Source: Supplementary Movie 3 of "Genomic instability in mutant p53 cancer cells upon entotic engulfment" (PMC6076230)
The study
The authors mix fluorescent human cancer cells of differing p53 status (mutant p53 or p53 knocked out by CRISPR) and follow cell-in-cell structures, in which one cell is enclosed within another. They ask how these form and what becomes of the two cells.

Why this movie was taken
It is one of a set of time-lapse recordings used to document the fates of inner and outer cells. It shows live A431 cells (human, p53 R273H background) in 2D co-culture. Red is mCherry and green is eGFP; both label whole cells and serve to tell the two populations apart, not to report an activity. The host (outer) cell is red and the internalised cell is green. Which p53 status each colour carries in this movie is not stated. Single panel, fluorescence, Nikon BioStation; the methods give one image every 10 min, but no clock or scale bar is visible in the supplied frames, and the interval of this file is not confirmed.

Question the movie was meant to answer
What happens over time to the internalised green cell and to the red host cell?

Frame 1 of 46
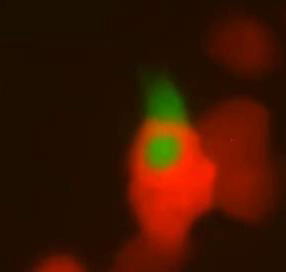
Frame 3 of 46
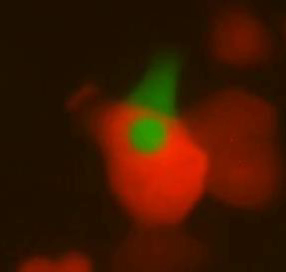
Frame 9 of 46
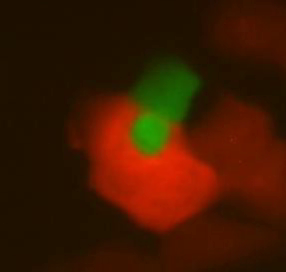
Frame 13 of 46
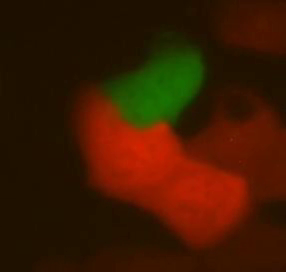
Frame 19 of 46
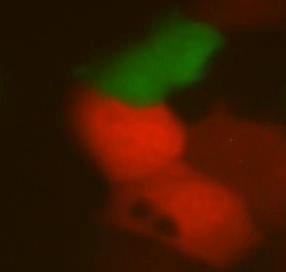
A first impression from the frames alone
Host and neighbour may be sisters that had just divided, or one binucleate cell that splits as the captive leaves. Seen: the mCherry body starts compact and very bright, then broadens and dims. A seam appears only at frame 11, in the same frame that the captive leaves, and by frame 13 there are two lobes with a waist and no rounding. When each later rounds (frames 34-35 and 42), the spheres are about the same size and both saturated, whereas the other mCherry cells that round in view at frames 39-40 are much dimmer. Established: cells thin and dim as they re-spread after mitosis, binucleate cells can sometimes be pulled apart by traction, and a captive can impair host cytokinesis. Inference: the pair could be post-mitotic sisters, with the captive inherited by only one, or a host whose separation finished once the captive left. The notes assume two packed neighbours and do not consider shared origin. If they are sisters, the host line divides twice around one engulfment episode.

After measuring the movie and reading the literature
One red mass is probably two touching cells
In one movie, a red mass that holds a green cell opens into two red cells as the green cell leaves; the likeliest reading is two cells already lying together, perhaps sisters, but no border can be measured before the exit, so one cell that split is not excluded.

Did the red host and the red cell that appears beside it share an origin, or was it one cell that parted as its green captive left? This is one event in one movie, and it cannot be decided from it.

The key test, an early border, is negative. Searching many chords across the mass, the deepest dip in frames 2-9 is 1.8-7.6%, in 8 of 8 frames within the range of single cells in the same movie (4.7-13.2%). It reaches 10.6% in frame 10, 14.2% in frame 11 and 18.2% in frame 13. Known daughters showed a border in 4 of 6 frames, so borders can vanish, but eight blank frames are more than that control explains. The early search area was smaller, which weakens the negative. A shallow dip does recur at the same place and angle in frames 7, 9 and 10 before becoming the seam, with an edge and a notch in frame 10; this is suggestive only.

What is seen: the mass spreads and dims without rounding, while its red content rises only 14% from frame 3 to 13, and 4% from frame 6. A second bright cell therefore did not arrive then. Both lobes later round and divide in two, 2 of 2.

Other movies argue weakly against a host splitting on release. In 0 of 2 releases followed closely did the host split; in Movie 9 that host had already failed a division and stayed whole. In the same movie, separate red cells settle into a mass with scarcely visible borders.

I therefore favour two cells, already separate and overlapping at frame 1 (about 0.80). Whether they are sisters is open. They touch, are bright, and differ in content by about 20% when flat (ratio 0.79-0.85, frames 29-32). They round seven frames apart, the lower being 8-14% smaller, though saturated. Against this, a dim red cell divides between the two, and another saturated red cell enters at frames 27-30. The birth was not filmed and the paper's time labels conflict.

The paper shows the two-lobed body in Fig. 3a without comment and follows only the upper cell in Fig. 3c. The nearest work is the paper itself, on failed host division, multinucleation and tripolar division; PMC5505699 and PMC9816111 cover mitotic entosis and disturbed cytokinesis.

Untested: any cause, nuclei, membranes, and whether the captive's exit drove the parting. A binucleate host that splits remains possible (0.12). Earlier frames or the phase channel would settle it.

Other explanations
(1) Post-mitotic sisters, captive kept by one: about 0.40, part of the best explanation. Against: birth not filmed, timing not specific, frame interval unknown.
(2) Unrelated packed neighbours: about 0.40. For: bright cells occur elsewhere in view. Against: two bright touching neighbours among mostly dim ones; no early border.
(3) One binucleate host splitting without rounding as the captive leaves: about 0.12. For: no measurable border in f2-9 (8 of 8), signal nearly conserved, parting coincides with exit. Against: recurrent weak dip at the future seam; both lobes divide in two; 0 of 2 releases elsewhere split the host, one of them a known failed-division host. No nuclear marker.
(4) Late cytokinesis delayed by the captive: about 0.06. For: same as (3). Against: no rounding or furrow at f1-10.
(5) Display, focus or compression artefact: about 0.02. Against: the seam persists and the lobes divide separately.

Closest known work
PMC6076230 (source, opened) is nearest: captives disturb host division, giving multinucleate hosts, some later dividing tripolarly; Movie 9 has release, then tripolar division. Same: the host's division and the captive's release in one lineage. Differs: no host parting without mitosis at release was found in it.
PMC5505699 (opened, passages): mitotic entosis; one or both daughters enter the same or different hosts. Differs: there the inner cell, not the host, has just divided.
PMC9816111 (opened, passages): cell-in-cell structures interfere with cytokinesis in Pals1 mutants; captives can be released. Differs: mouse cortex; no split at release in passages read.
PMC3741384 (abstract in search only): cytokinesis-blocked cells become bi- and multilobular; no engulfment. A lead only.
Left as new: nothing in the favoured reading; only rival (3)/(4), unproven, would be.

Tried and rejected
Frame interval from figure labels: labels conflict. Lower/upper content over all frames: segmentation unstable (0.30-1.26 in a check, 0.49-0.85), kept only for f29-32. Mitotic sphere brightness: saturated, lower bounds only; halo equal for both but weak. Division timing as proof of sisters: another red cell divides in the same window. Solidity as waist measure: dominated by the opening of the captive's hole. Earlier claim that the daughters' weak seam explains the missing early border: narrowed after a check (2 of 6 frames only). Chord test at f1-10 searches only the part below the captive, so fewer chords (117-575) than later (949-1711), which lowers the maximum expected there; this weakens the negative result. Notches of 2.0-2.8 px in f3-5: too small to use. A check search: nothing relevant.

